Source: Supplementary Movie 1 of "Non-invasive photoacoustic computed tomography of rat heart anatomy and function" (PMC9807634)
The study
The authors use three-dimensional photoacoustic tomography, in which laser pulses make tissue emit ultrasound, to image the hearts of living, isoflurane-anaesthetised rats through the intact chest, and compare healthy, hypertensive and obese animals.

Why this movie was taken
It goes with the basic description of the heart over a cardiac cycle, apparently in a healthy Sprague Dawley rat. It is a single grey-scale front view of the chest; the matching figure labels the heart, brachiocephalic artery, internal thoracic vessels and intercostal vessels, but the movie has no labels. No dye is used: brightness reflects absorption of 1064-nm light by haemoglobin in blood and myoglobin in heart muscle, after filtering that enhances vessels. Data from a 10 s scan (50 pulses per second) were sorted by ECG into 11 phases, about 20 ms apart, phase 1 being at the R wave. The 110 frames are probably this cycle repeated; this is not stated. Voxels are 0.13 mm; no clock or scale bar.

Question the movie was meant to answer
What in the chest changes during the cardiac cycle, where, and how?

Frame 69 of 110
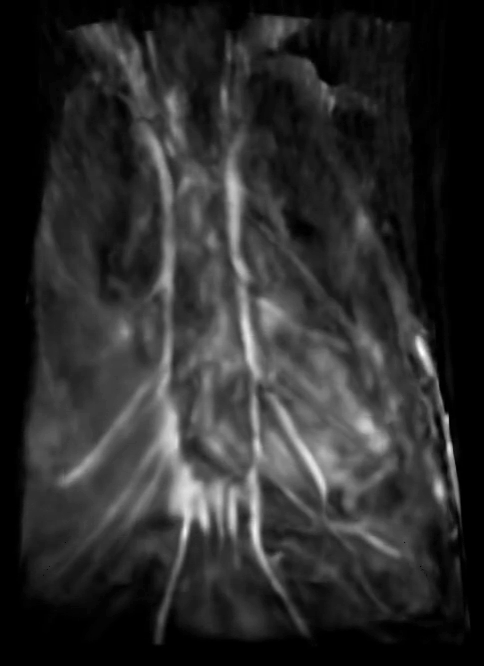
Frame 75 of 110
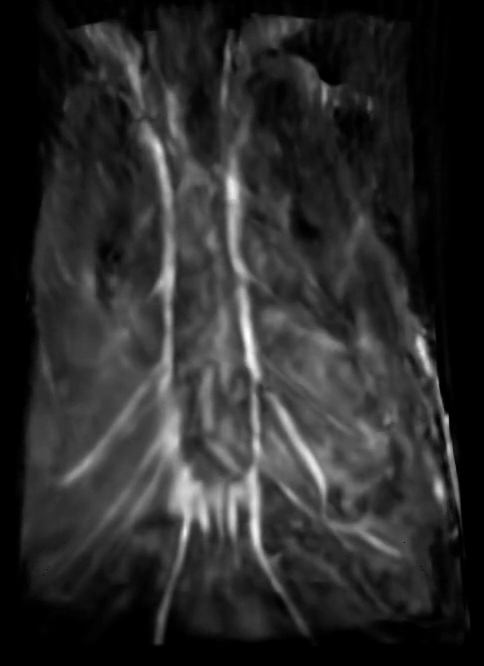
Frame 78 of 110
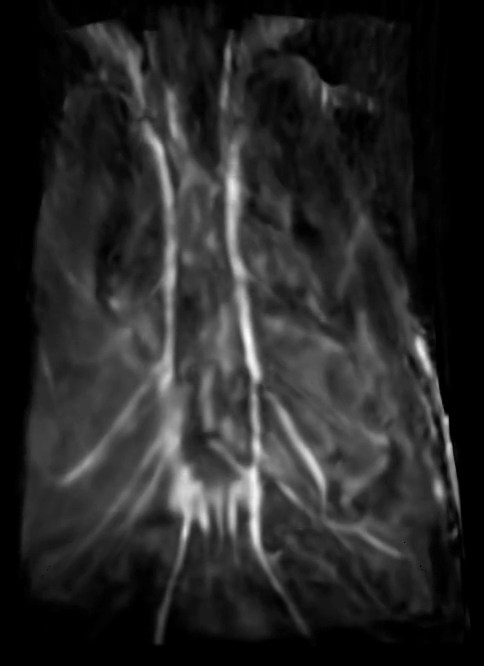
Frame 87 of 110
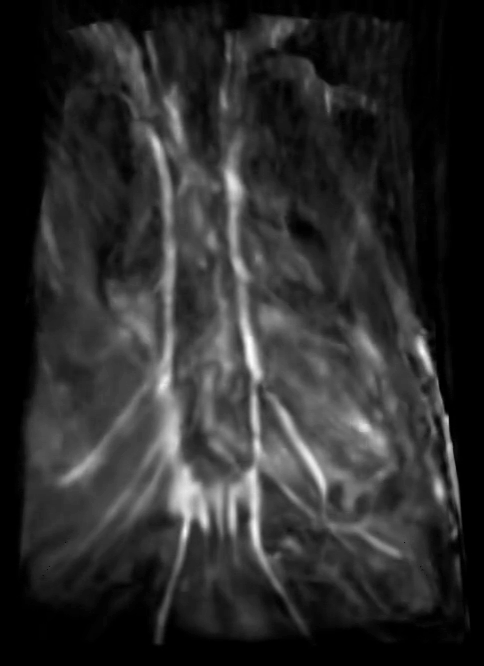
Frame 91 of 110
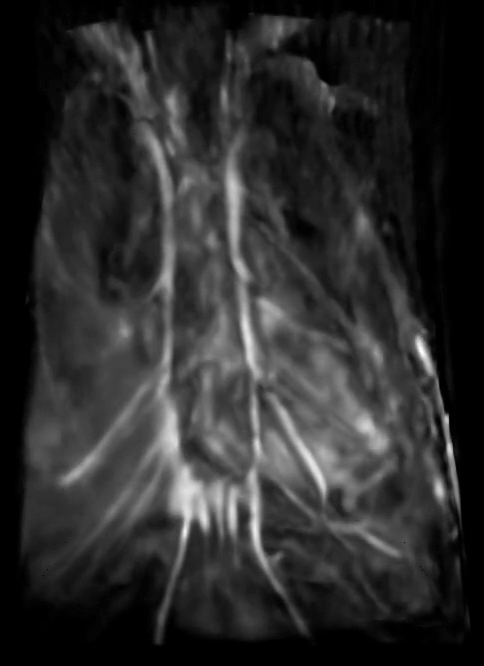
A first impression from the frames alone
Wall fades almost in place during contraction, and the apical rim reopens before its brightness returns. Seen: the wall behind the left ribs dims with little inward travel of its border, leaving a sharply bent apical rim. The rim opens into a smooth curve by about frames 83-85, and strong wall signal returns only by frame 87. The same order appears at frames 17-21, 39-43, 61-65 and 105-109, but these are replays of one averaged cycle. Known: ventricles shorten along their length, twist, and squeeze blood out of intramural vessels in systole. Inference: shape and brightness are separable, so brightness is not a simple volume signal. Besides depth, twist and filtering, intramural blood squeezed out and then restored could add to the fading. The background does not discuss this order.

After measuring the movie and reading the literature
Heart wall dims as it contracts and moves
In one averaged rat heartbeat the left heart wall dims during contraction, but much of it also moves inward, part of the dimming affects the whole picture, and the bent tip straightens before the glow returns by less than the time between measurements.

The tests that would settle the cause (unfiltered volumes corrected for light, an independent motion measure, other rats) cannot be run here. What follows is one averaged beat of one rat.

A contracting ventricle narrows, shortens and draws away from the chest, so a light-based view from the front should see its wall dim. The claim was that this wall fades without moving, and that its tip reopens before brightness returns.

The movie is a 22-frame loop, about two frames per 20 ms phase; its repeats add no evidence. Fading is seen: 23 of 30 left-heart tiles dim by more than 15%, and the apical spot falls by about 40% and jumps back at frame 87. The bent rim is visible and is printed in Fig. 2a at 6/11 T. 'In place' holds at 2 of 4 tracked positions, near the tip; the 2 lateral positions move 15-20 px.

The order is below the time resolution. Rim rays recover at a median of frame 84.67; 17 of 23 dimming tiles recover later, but only 1 by a full phase, and apical tiles split 4 to 4. In the coronal movie the lateral wall recovers at 86.5 but the apex at 84.5, with the rim. One lateral ridge recovers position and brightness together. During contraction brightness leads instead.

Part of the change is not specific to the wall. All 5 regions tested, including the skin edge, brighten 6-8% between frames 86 and 87. A self-normalised vesselness image in the processing is a plausible, unproven source. Dividing by static tissue still leaves a 15-18% fall.

Wall brightness follows the paper's control ventricular volume (r = 0.91; 0.96 after gain correction), so these data do not show that brightness departs from volume. Nor do they prove that it measures volume: right-chest tissue correlates at 0.845, and some dimming tiles correlate poorly, down to 0.37.

Blood squeezed from the wall has the right sign, but the published swing in swine is about 1.5 percentage points of tissue. In the sagittal movie an apical blob brightens during contraction, which suggests redistribution. Untwisting before filling is known in humans, but a projection cannot show rotation. Neither mechanism is tested here.

I conclude, as inference, that ordinary contraction and refilling, viewed through projection and processing, explain most of what is seen. Supplementary Fig. S4, which might show the dimming, could not be opened.

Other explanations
1. Processing or gain alone. For: static regions change too, including the 6-7% step at frame 87. Against: wall still falls 15-18% after division by static tissue and recovers at the same time (86.1 or 85.7); the internal thoracic vessel changes the opposite way. Likelihood about 0.12 as the whole cause; as a contributor likely.

2. Intramural blood squeezed out. For: in swine, intramyocardial blood volume is 7.7% at end-diastole and 6.2% at end-systole, the right sign. Against: about 1.5 percentage points of tissue, which I infer is small beside a roughly 40% fall of the spot; filtered pixel values are not linear, so this is not decisive. In Movie 2 an apical blob brightens in systole (158 to 207). Likelihood about 0.05 as main cause; untested here.

3. Apical reshaping or untwisting before filling. For: rim straightening at about 0.64-0.73 T is at or just before the volume rise at about 0.70 T; untwist during isovolumic relaxation is known in humans. Against: rotation cannot be seen in a projection, the bend may be two structures overlapping, the lead is under one phase, and the Movie 3 apex recovers brightness at 84.5, with the rim. Likelihood about 0.25 as a contributor to the rim change.

4. Interpolation creating the smooth arc. For: about two frames per phase. Against: the edge moves outward progressively over frames 84-87. Likelihood about 0.1.

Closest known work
Nearest, opened: PMC9807634, the source paper; same images and volume curves, no rim-versus-brightness order.
PMC6148063 (opened, passages): isolated beating mouse heart; one voxel in the left ventricular wall gives a cyclic photoacoustic signal used to mark systole and diastole. Same: cyclic wall signal. Differs: ex vivo, no rim shape.
PMC12660765 (opened, passages): non-invasive optoacoustic mouse heart at 200 volumes/s; systole, diastole and volumes; no wall fading versus shape in the passages read.
PMC13184369 (opened, passages): intramyocardial blood volume lower at end-systole in all 10 swine studies.
PMC4393164 (opened, passages): human apical untwist during isovolumic relaxation, measured by echo.
PMC4486932, PMC6557887, PMC9925423 (not opened, search listing only).
Left as new: only the sub-phase lead of rim straightening over brightness in one averaged beat.

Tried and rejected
Unrestricted border detection jumped between edges; restricted rays and tracked ridges replaced it. Front-edge detection in Movie 2 failed at y = 440-480 and was used at y = 500 and 520 only. Rim tracing jumped between limbs, so no kink angle is reported. Gain correction did not remove the fading. The five apparent repeats are loops, so were not counted. On check, the volume correlation proved non-specific because nominally static tissue shares it. Measurements against the stated order: 6 of 23 tiles recover earlier than the median rim ray, 4 of 8 apical tiles earlier, and the ridge at (370,420) brightens at 86.07 before its position recovers at 86.51. Searches found no paper on this order, but cover only openly licensed titles and abstracts.

